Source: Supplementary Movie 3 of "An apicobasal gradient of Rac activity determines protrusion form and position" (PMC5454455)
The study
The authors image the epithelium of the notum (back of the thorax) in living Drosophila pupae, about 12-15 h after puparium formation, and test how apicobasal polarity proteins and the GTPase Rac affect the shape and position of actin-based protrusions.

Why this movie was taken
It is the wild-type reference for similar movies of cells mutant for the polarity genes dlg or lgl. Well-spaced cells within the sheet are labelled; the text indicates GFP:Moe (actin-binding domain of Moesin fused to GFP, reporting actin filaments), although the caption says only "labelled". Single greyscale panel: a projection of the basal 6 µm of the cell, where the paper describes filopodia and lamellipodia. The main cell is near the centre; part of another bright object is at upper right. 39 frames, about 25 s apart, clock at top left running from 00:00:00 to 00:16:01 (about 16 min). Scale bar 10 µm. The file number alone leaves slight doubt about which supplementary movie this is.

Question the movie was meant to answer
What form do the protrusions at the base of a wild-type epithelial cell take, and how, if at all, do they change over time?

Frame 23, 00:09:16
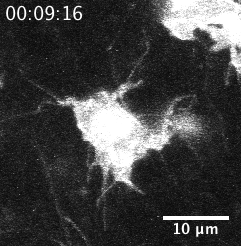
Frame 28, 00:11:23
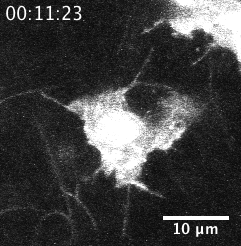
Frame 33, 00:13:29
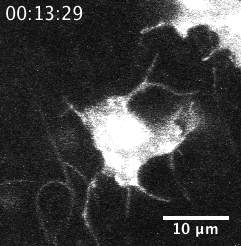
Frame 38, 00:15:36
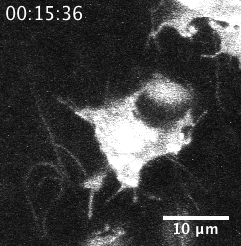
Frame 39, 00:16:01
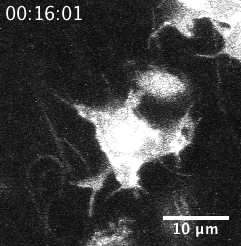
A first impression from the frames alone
A faint external strand becomes bright after meeting the cell, then a small sheet forms at the meeting place. Seen: up to 12:13 the strands here are thin and dim and radiate from a node on a long process separate from the cell. From 12:39 to 13:04 one reaches the cell's lower corner, and by 13:04-13:29 it is much brighter and appears continuous with it. At 15:36 a small sheet appears at its top, and by 16:01 it has several pointed corners. The earlier notes treat ownership as uncertain but do not raise the order: meeting, brightening, then sheet. Inference: contact could trigger local actin assembly, in this cell or in the partner, which would be a contact-induced switch from filopodium to sheet. Alternatively the process simply moved into the imaged depth, or belongs to the cell itself.

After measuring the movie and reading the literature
Cell's own filopodium crosses a strand, then widens
A thin finger that brightens and sprouts a small sheet late in this fly-epithelium movie is most likely the cell's own finger crossing a dim strand that slides past, and one such event cannot show that touching the strand caused the sheet.

Epithelial cells of the fly notum continually put out and withdraw basal filopodia and small lamellipodia. The first reader saw a dim strand, belonging to a separate long process, reach the cell, brighten and then grow a sheet, and suggested that contact might trigger actin assembly. This is one event in one cell, in one colour and a depth projection, so contact, ownership and cause cannot be tested directly.

The appearances are real. The strand rises from 43-53 units above background at frames 30-31 to 85 at 32 and 116 at 37, while the external process stays at 24-38; a link to the cell corner stands out from frame 31. Bright area grows from 18 to about 200 pixels between frames 35 and 38, giving a pointed sheet of about 4-5 um2.

The strand's identity was probably misread. The dim external branch lies beside it at frames 29-32 and remains a separate dim line to the end. From frame 33 the strand shifts by 0 to -2 pixels per frame, like the cell, while the external network slides on, about 12 um over frames 24-39. The simplest inference is the cell's own filopodium, its base unseen until frame 31. Before then its position was placed by hand, and later capture by the cell is not excluded.

The order is less striking than described. The lines already overlap at frame 28, about 100 s before the brightness step, and the sheet has a bulge from 33-34 and a triangle at 37. Length times brightness is roughly constant from 33 to 37, although width-summed signal rises.

Controls are mixed. Two other dim lines meet the cell edge without a sheet in the frames viewed to 21, so a sheet follows in 1 of 3 meetings. A sheet also forms at frames 4-8 without any strand, but that protrusion lay against a bright blob at frames 2-4, and a filopodium arises where the second line meets the cell; both count somewhat for contact. Neither mutant movie shows the sequence clearly (0 of 2). Unchanged dim lines at frames 37-39 argue against a whole-field focus jump; local tilt remains possible.

The paper already describes dynamic basal filopodia and lamellipodia with form set by Rac; I found no contact trigger in what I read or in Figs 1-5. Filopodial contact followed by a local lamellipodium is known in macrophages. I judge this ordinary protrusion turnover plus a crossing in projection (about 70%), with contact induction at about 12%.

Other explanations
1. Contact-induced actin assembly and filopodium-to-sheet switch (about 12%). For: overlap at frame 28, brightening at 32, bulge from 33, all near the crossing; blob apposition before the frame 4-8 sheet and a filopodium at the second dim-line meeting. Against: 1 of 3 dim-line meetings followed by a sheet; overlap in projection is not contact; sources read report no contact cue.
2. Brightening and sheet arise only by movement or tilt into the imaged slab (about 12%). For: two other bright objects appear at frames 37-39; the strand's base is unseen at 29-30; brightness rises as length falls. Against: dim external lines do not change at 37-39 (29-33), cell registration stays at 0.94 or better, and the sheet has a graded precursor over five frames, so no whole-field jump; local tilt is not excluded and may explain the frame 31-32 step.
3. The strand belongs to the external process or a third cell and is captured (about 6%). For: at frames 29-30 it seems to radiate from the external branch. Against: from frame 33 it does not move with that network and is broadly joined to the cell from 32 on. Capture itself could also make it keep station, so the motion test does not exclude this before frame 31.

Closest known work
Nearest: PMC5454455 (source, opened): same cells, basal filopodia and lamellipodia, form set by Rac; no contact trigger in what I read. PMC3104346 (opened, passages): same notum cells and reporter, basal filopodia and lamellipodia, intermittent contacts between non-neighbouring cells; no sheet after contact in passages read. PMC3791455 (opened, passages): stable contacts of macrophage filopodia with bacteria stimulate a local lamellipodium; same order of events, different cell and partner. PMC4167701 (opened, passages): lamellipodia overrun filopodial shafts in cultured fibroblasts; substrate, not cell contact. PMC7862658 (opened, passages): contact-dependent filopodial migration of Drosophila myotubes lacking lamellipodia. PMC10511103: abstract only. Left as new: only one uncontrolled example of a filopodium crossing a strand before widening; nothing established.

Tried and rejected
A least-cost path test for the link was rejected: its null routes ran into bright features (null means 26-62, as high as the link); replaced by lines with parallel offsets, which are contaminated by an out-of-focus blob at frames 27-28, so no link is claimed there. Frames 4-8 as a contact-free control: rejected after measuring the blob apposition; kept only as strand-free. The automatic bend row (198-216, frames 31-39) is noisy, and last-row values reach the search limit; neither is used. The 'upper own filopodium' control fails at frame 39 (143). Integrated strand values at 38-39 include the sheet and the lower object. Thresholded centroid failed at frame 24; replaced by registration. In s2 a star-shaped node lies near a dim neighbour's process, but it was already branched at frame 1.

